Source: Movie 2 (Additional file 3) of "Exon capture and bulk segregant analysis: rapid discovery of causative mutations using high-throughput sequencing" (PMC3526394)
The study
The authors work with recessive mutants of the frog Xenopus tropicalis from a forward genetic screen. They sequence captured exons from pools of mutant and wildtype embryos to find the mutated genes, and they examine the mutants' phenotypes. One mutant line is called grinch.

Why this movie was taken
It is part of an assay of cilia-driven fluid flow over the embryo's skin, which has multi-ciliated epidermal cells. A grinch mutant embryo is filmed; a wildtype embryo is filmed in a separate movie for comparison. The embryo sits dorsal side up in a wedge-shaped hole cut in agarose, and 1 µl of diluted 5 µm polystyrene beads is released dorsally. The beads are red and serve as tracers of fluid movement; they do not label any tissue. Single panel in colour, taken with a DSLR camera; dorsal view, anterior to the right. Frame interval, embryo stage and scale are not stated.

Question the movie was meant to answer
How, if at all, do the beads move around and along the surface of a grinch mutant embryo, and is it the same on the left and right sides?

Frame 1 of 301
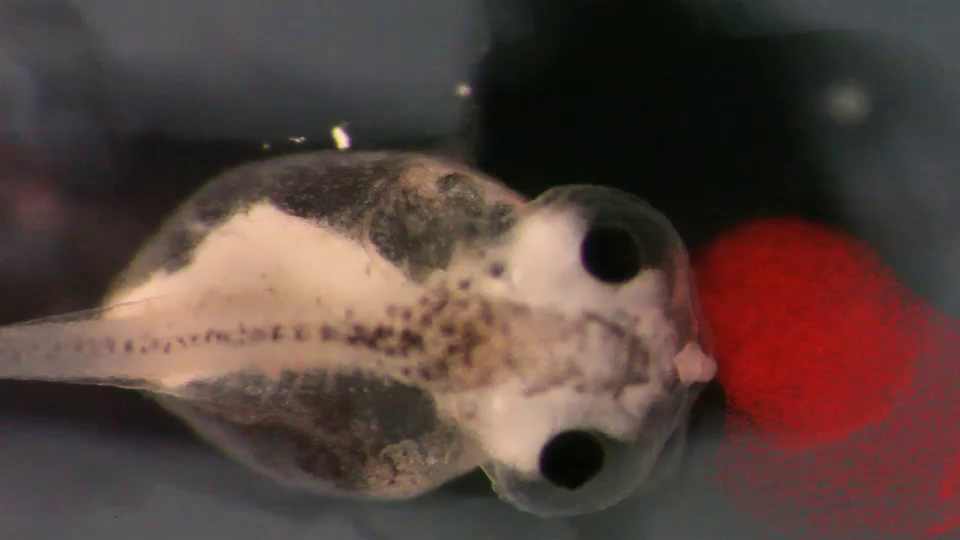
The system is the skin of a *Xenopus tropicalis* tadpole acting as a fluid pump. In normal embryos, multiciliated cells scattered through the epidermis each carry many motile cilia, driven by dynein arms sliding microtubules. The cells share a planar orientation and beat in a coordinated way, so fluid sweeps over the skin, broadly from head to tail, and probably helps clear debris and renew water at the surface. The individual cells and cilia are not resolved here, so the beads must report their output: steady, directed transport along the flanks would imply working cilia. Beads of 5 µm diffuse very little, so a nearly stationary cloud would point to lost or uncoordinated beating.

This grinch mutant has pigmented eyes and melanophores over the head and dorsal midline, so eye and pigment development have gone well ahead. Clear, distended spaces surround the eyes and balloon out along both sides of the trunk, suggesting oedema, perhaps from failed fluid balance or circulation; the frame cannot say which. The wildtype embryo filmed for comparison has a slim trunk without these spaces.

The beads lie in a dense, rounded cloud against the snout, with a sparser patch toward the embryo's right, and no obvious stream yet follows either flank. This uneven starting supply matters for any later left-right comparison, and one frame cannot show whether the cilia are beating.

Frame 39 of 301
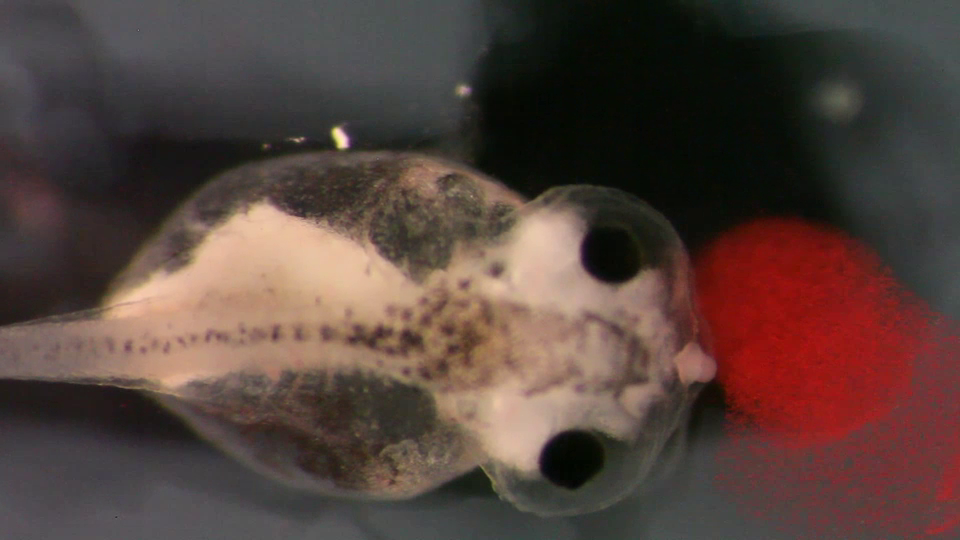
The mutant skin produces no visible bulk flow over this stretch. The bead cloud keeps its rounded outline against the snout, the sparser patch on the embryo's right stays put, and no stream of beads passes the eyes or runs along either flank. Bead patterns inside the cloud shift by no more than about a thirtieth of an eye diameter, while beads just against the snout edge minutely toward the head. This is far too little to count as transport toward the tail.

Cilia beating in concert on the head should draw in nearby beads, as they do in the companion wildtype movie, where beads stream past both eyes. This stillness therefore fits weak, absent or uncoordinated beating. It cannot separate paralysed cilia from missing or misoriented ones. The real time elapsed is unknown, and beads settled on the agarose, or lying beyond the thin layer that cilia stir, could also stay still.

A defocused speck in front of the head, on the embryo's left, drifts slowly tailward, so the water is not completely still. With neither side carrying beads, left and right cannot yet be distinguished.

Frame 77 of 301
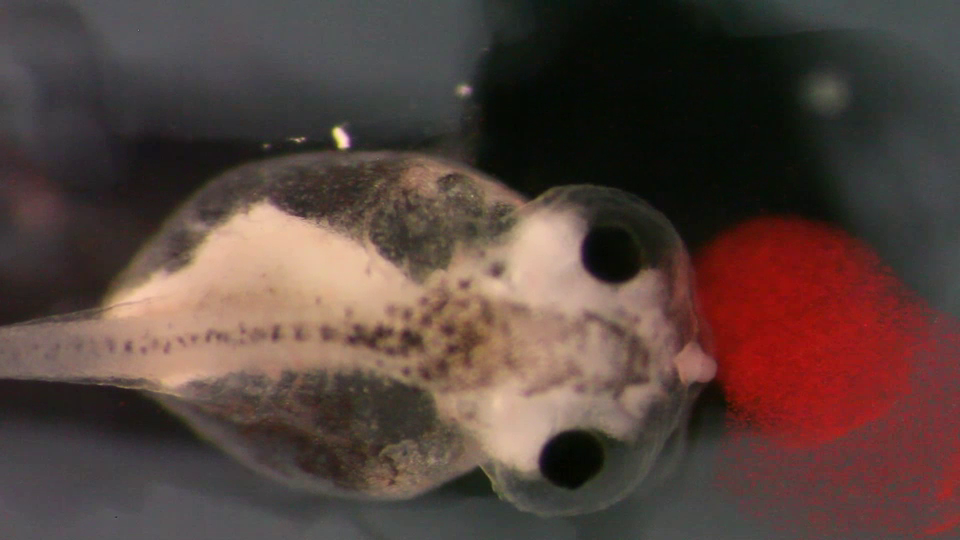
The mutant's skin still moves no beads along the body. The dense cloud stays against the snout with almost the same outline, its rim changes only marginally, and no stream forms past either eye or flank. This continued stillness strengthens the case for weak, absent or uncoordinated ciliary beating, although beads settled on the agarose would also resist a gentle current. The embryo itself holds its position, so swimming or twitching is not disturbing the beads.

One small particle does move: a defocused speck in front of the head, on the embryo's left, drifts slowly and steadily tailward and slightly away from the midline. It lies well off the skin and out of the focal plane, so convection or flow left over from releasing the beads probably carries it, though very weak ciliary flow cannot be excluded. The water is therefore not perfectly still, and one distant speck is not evidence of a left-right difference.

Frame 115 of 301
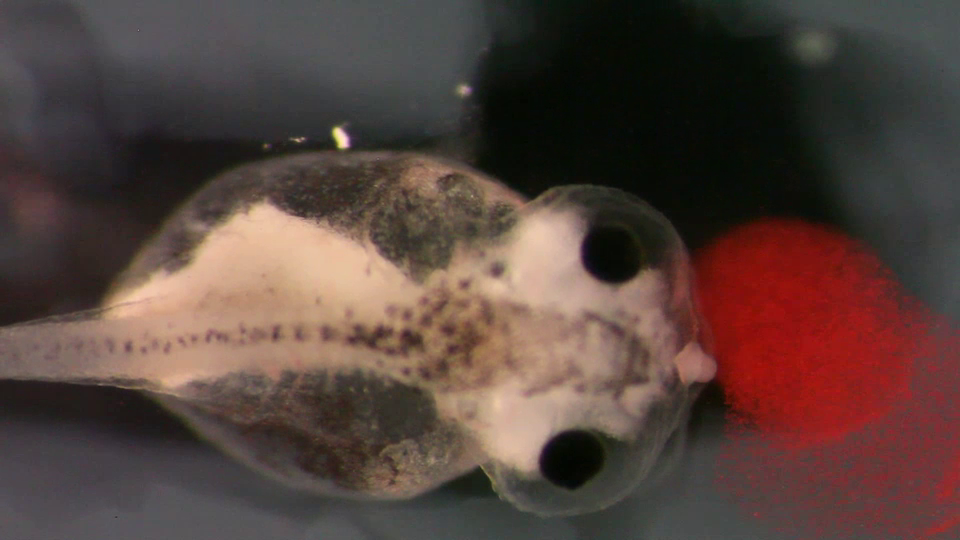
The mutant skin still drives no visible transport along the body: no bead stream rounds the head or follows either flank, and the trunk and tail stay still. The water around the embryo is briefly disturbed, however, and this tests the tracer. The defocused speck on the embryo's left creeps tailward, then about two thirds of the way through jumps away from the midline by roughly two thirds of an eye diameter. A few frames later the whole bead cloud, dense part and sparser patch alike, shifts the opposite way, toward the embryo's right, by about a tenth of an eye diameter. Embryo and debris stay in place, so the mount did not move.

Beads that shift this readily are probably still suspended and not stuck to the agarose, so their failure to leave the snout is hard to blame on settling. The beads beside the snout shift least, as expected where water drags against a passive surface. Coordinated cilia should drive a persistent tailward flow, so a sudden sideways sway fits convection or air moving over the water better. No beads have reached either flank, so this is no fair test of left-right symmetry.

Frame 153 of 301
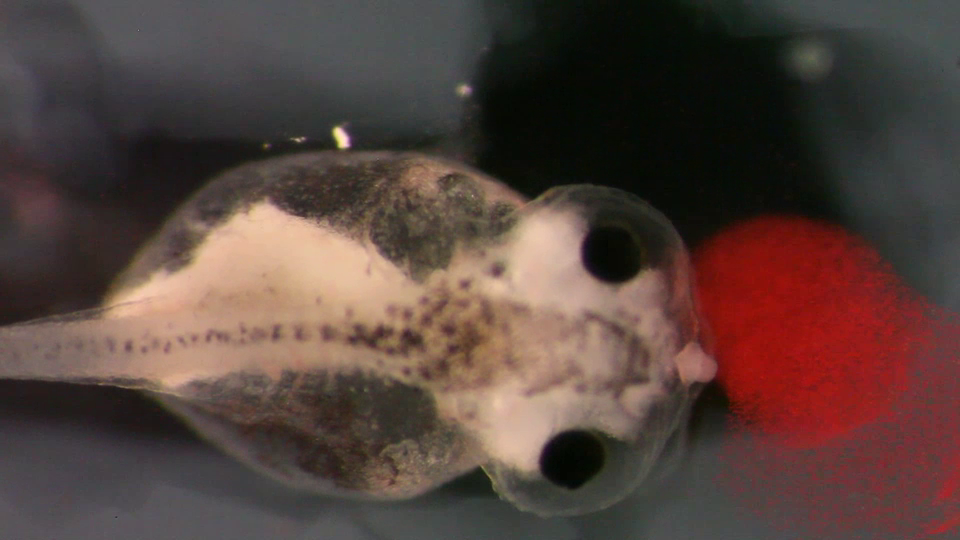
The mutant skin still generates no visible surface current. The beads touching the snout are not drawn around the head, and both flanks remain empty, with the trunk and tail motionless. What the beads do report is passive movement of the water: the whole cloud, including the sparser patch, swings back toward the embryo's left by about a tenth of an eye diameter in roughly the first two thirds of the interval and then holds. The speck on the embryo's left also reverses, drifting back toward the midline, mostly in the later part.

The beads therefore respond to gentle water movement, which argues that most are suspended. In a working ciliated epidermis, suspended beads this close to the skin would be expected to peel away toward the tail, so their persistence here further supports weak, absent or uncoordinated beating. Coordinated cilia should drive flow in one persistent direction, so a cloud and a speck that both reverse fit slow convection or surface disturbance better. Just left of the snout midline the cloud's edge also creeps very slightly onto the head, but no beads continue past the eye. Left-right symmetry remains untested.

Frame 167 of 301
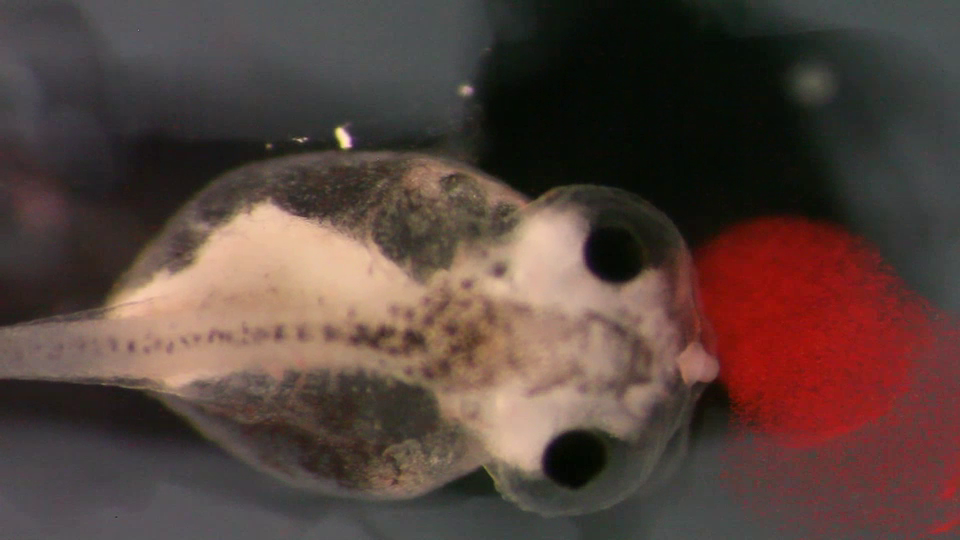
The mutant skin still carries no beads away. The dense cloud keeps its contact with the snout and its outline, no stream leaves it along either side of the head, and both flanks stay empty. The embryo, the nearby debris and the cloud make the same tiny forward shift together, so the mount or camera probably moved, and neither swimming nor pumping is implied.

The defocused speck on the embryo's left travels independently, continuing toward the midline at a fairly even pace without turning tailward. The beads also slip very slightly in that same sideways direction, toward the embryo's right, by about a thirtieth of an eye diameter, while the embryo does not. Water at both places is thus moving weakly across the body axis, which fits slow convection and not a head-to-tail ciliary current. The evidence remains consistent with weak, absent or uncoordinated beating, without showing which, and offers no left-right comparison.

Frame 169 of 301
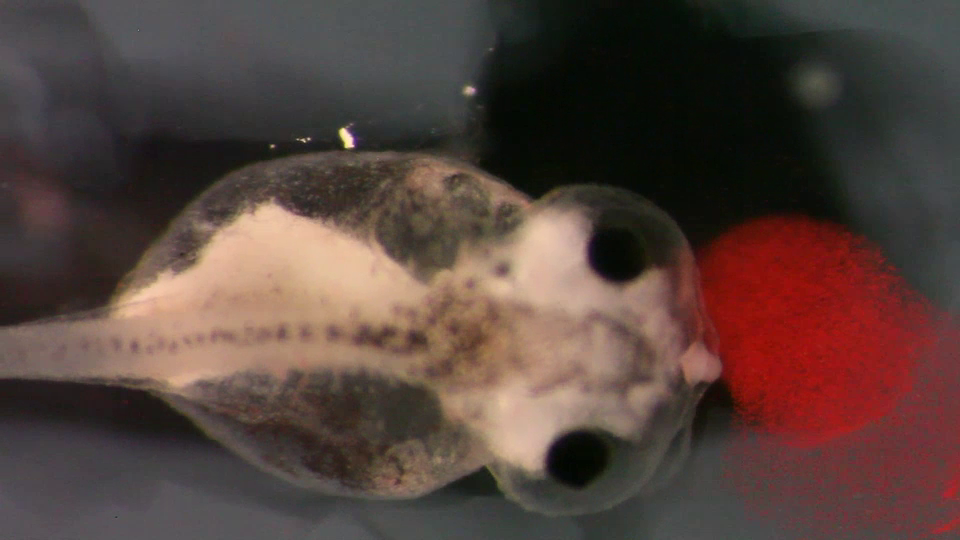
The mutant skin shows no change in fluid transport over this very short interval. The embryo, the debris beside it, the bead cloud and the defocused speck all shift forward together by about the same small amount, and fine skin detail softens slightly, so the mount or camera moved and focus changed a little. The embryo did not swim or twitch. Epidermal cilia could not move debris and tissue in step with the beads, so this shift says nothing about their beating.

Relative to the snout, the beads keep their position and none peels off along either side of the head. Two frame steps are too few to reveal slow flow, so this adds little to the case for weak, absent or uncoordinated beating, and left-right symmetry remains untested. The speck's independent drift is not detectable here.

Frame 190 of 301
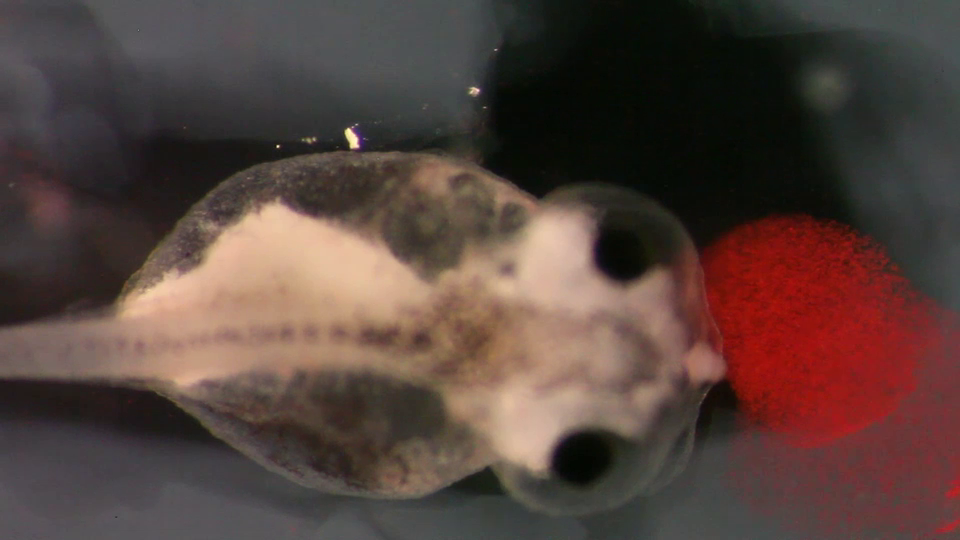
The mutant skin still moves no visible beads: the dense cloud keeps its outline against the snout, and nothing streams past either eye or along the flanks. Embryo, debris and cloud again creep forward together while focus changes, so this is mount, camera or focusing movement, not swimming.

The focal plane has moved deeper, and this helps place the beads. As the dorsal melanophores blur, the debris, the flank margin and the part of the dense cloud on the embryo's left sharpen, whereas the sparser patch on the embryo's right blurs with the melanophores. The tracer is therefore spread through depth: the sparser patch lies near the level of the dorsal skin and much of the dense cloud near the level of the flanks. Focus alone does not show that beads have sunk during the movie, and beads at several depths are more consistent with a suspended cloud. Those touching the snout should be within reach of nearby ciliated skin, and they are not drawn away, which still fits weak, absent or uncoordinated beating.

The defocused speck moves only slightly relative to the embryo, forward rather than tailward, so it shows no head-to-tail flow. Left and right remain untested.

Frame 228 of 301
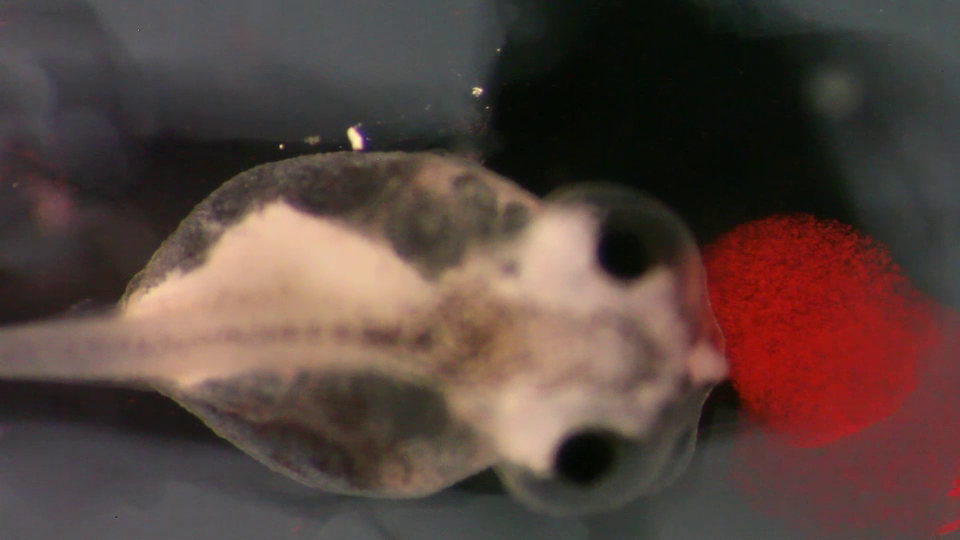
The mutant skin still carries no visible beads away from the snout. The dense cloud keeps its outline, the sparser patch on the embryo's right gains no tailward tongue, and both flanks remain empty. Embryo and debris creep forward again early in the interval and then stop, while the dorsal melanophores blur a little further, so mount or focus drift explains most of the apparent change. The dense cloud follows but lags the snout by about a thirtieth of an eye diameter. Part of that lag may come from focusing on a different depth of beads; if it is real movement, it is far too small to carry beads past the head.

The defocused speck on the embryo's left moves on its own, slipping slightly forward and toward the midline, mostly late in the interval. Ciliary flow over *Xenopus* skin normally runs broadly from head to tail, so this direction again fits slow background water movement better than epidermal pumping.

The long absence of transport remains consistent with weak, absent or uncoordinated beating. Neither flank has received tracer, so left-right symmetry cannot be judged.

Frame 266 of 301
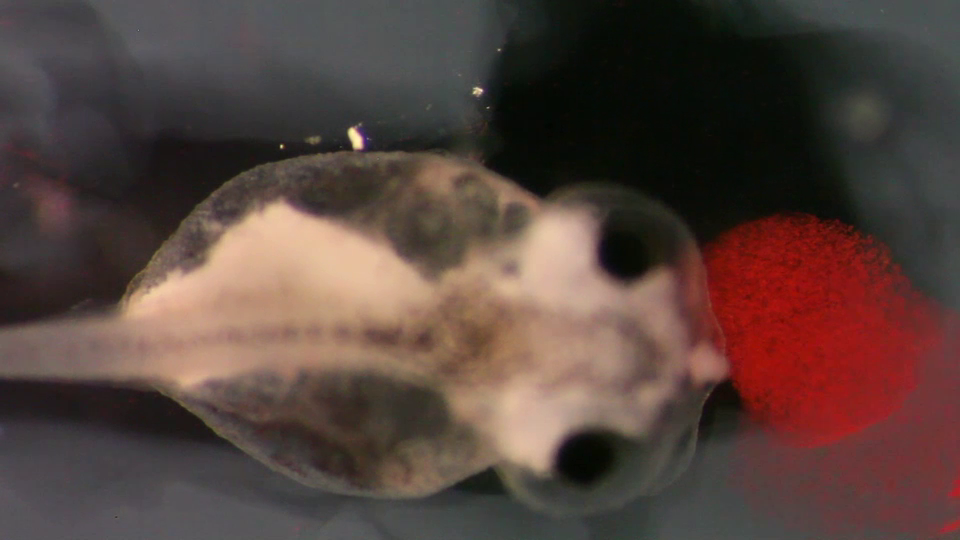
The mutant skin still moves no visible beads, and this interval tests that more cleanly because the mount drift has nearly stopped: embryo, debris and cloud all hold position. The cloud keeps its outline and its contact with the snout, and no beads peel off around either eye or along the flanks. The grains at its rim also stay in place, so no appreciable current shears them, although some may have clumped.

The defocused speck on the embryo's left now moves more clearly, travelling forward and toward the midline by about half an eye diameter in each direction at a fairly even pace. Since the embryo is steady, this is probably real water movement, and it runs away from the tail, opposite to the usual head-to-tail ciliary flow. Slow convection remains the likeliest cause, though a distant return current cannot be excluded. Weak, absent or uncoordinated beating still fits, and left-right symmetry remains untested.

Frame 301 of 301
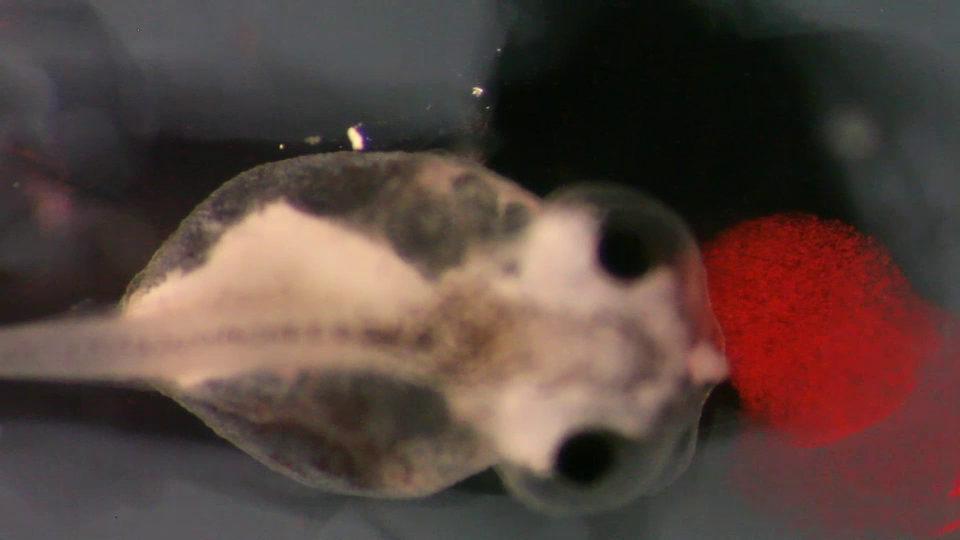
The mutant skin ends the movie as it began, moving no visible beads along the body. The dense cloud keeps its contact with the snout, its rim holds position to within about a thirtieth of an eye diameter, and no stream passes either eye or follows a flank, while the embryo and nearby debris stay still.

The defocused speck on the embryo's left barely moves at first, then slips toward the midline and slightly tailward. It slows and edges back a little at the end. Having gone forward in the previous interval, it has changed direction again, which fits wandering background water better than the persistent flow of coordinated cilia.

Across the recording, the mutant epidermis shows no effective head-to-tail transport, probably because ciliary beating is weak, absent or uncoordinated. Settling is a weak explanation, since the cloud swayed freely when the water was disturbed midway. In the companion wildtype movie beads sweep past both eyes and along the trunk within a similar number of frames, so the assay can show flow when it exists. Here neither side draws beads away, although the uneven supply could hide a subtle left-right difference, and cilia imaging would be needed to identify the defect.

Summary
In *Xenopus* tadpoles, multiciliated epidermal cells normally beat dynein-driven cilia in a shared direction, sweeping water broadly from head to tail. Cilia are not resolved here, so the beads report the skin's output. Real time is unknown, so events are given by frame.

At frame 1 the grinch mutant has a dense bead cloud against its snout and a sparser patch toward its right. The cloud keeps its rounded outline and contact with the snout to the end. Its clearest real movement is passive: a defocused speck off the embryo's left jumps away from the midline around frames 97 to 106. The whole cloud then sways toward the embryo's right by about a tenth of an eye diameter by frame 116, and swings back by about frame 140. The embryo stays still throughout, so this was stray water movement acting on beads that are mostly suspended. Between about frames 160 and 210, embryo, debris and cloud shift forward together while focus deepens, so this was not swimming or pumping. From 228 to 301 embryo and cloud hold almost still, while the speck wanders and reverses.

The mutant skin therefore shows no effective transport, probably because beating is weak, absent or uncoordinated.

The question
The beads do not visibly move around or along this grinch embryo. None rounds either eye or forms a stream on either flank, so both sides look the same in lacking transport. Frames 1 to 77 and 228 to 301 show this most cleanly, because the embryo is nearly still and the water little disturbed.

The companion movies show what the assay can detect. In the wildtype, beads stream tailward past both eyes and along the trunk. In the two rescued grinch embryos, beads stream mainly along the injected side. Tailward bead motion beside the head in the wildtype is typically 0.5 to 0.7 pixels per frame, and about zero here; this comparison is rough because frame interval and scale are not stated.

The movie is clear about the absence of bulk bead flow. It cannot exclude very weak flow: just left of the snout midline the cloud's edge creeps toward the head by about a fifth of an eye diameter by frame 153, which could be slumping, convection or residual flow. It cannot exclude a subtle left-right difference either, since the bead supply is uneven and neither flank receives visible tracer from the cloud. Settling is unlikely to explain the stillness, because the cloud sways when the water does. This movie cannot show which ciliary defect is responsible.

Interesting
1. The trunk and the tissue around the eyes look distended with clear fluid from frame 1. The companion wildtype is slim, while the rescued grinch embryos, each injected on one side, still show clear ballooned flanks. This could be oedema. In *Xenopus laevis*, knockdown of the cilia gene *fam183a* gives pericardial oedema, which its authors say could reflect defective nephrostome cilia or cardiac or lymphatic dysfunction [PMC6168554]. I am fairly confident of the swelling and unsure of its cause. Pronephric dye clearance, nephrostome cilia imaging and heartbeat recordings would test this.

2. The trunk looks asymmetric: a broad pale wedge of tissue lies on the embryo's left, with no equally large one on the right. This could reflect gut position or altered laterality, but tilt, lighting or normal gut asymmetry could explain it. My confidence is low. Ventral scoring of heart and gut, with *pitx2c* staining in siblings, would test it.

3. A pale pink nub projects from the snout midline throughout, and the rescued embryo injected on the left has a similar one. It may be cement gland, everted oral tissue or a facial malformation. It loses focus later than the dorsal melanophores as the focal plane deepens, so it probably lies below the top of the head. I am sure it is present and unsure of its identity. Ventral imaging, cement gland markers and histology against wildtype would settle it.

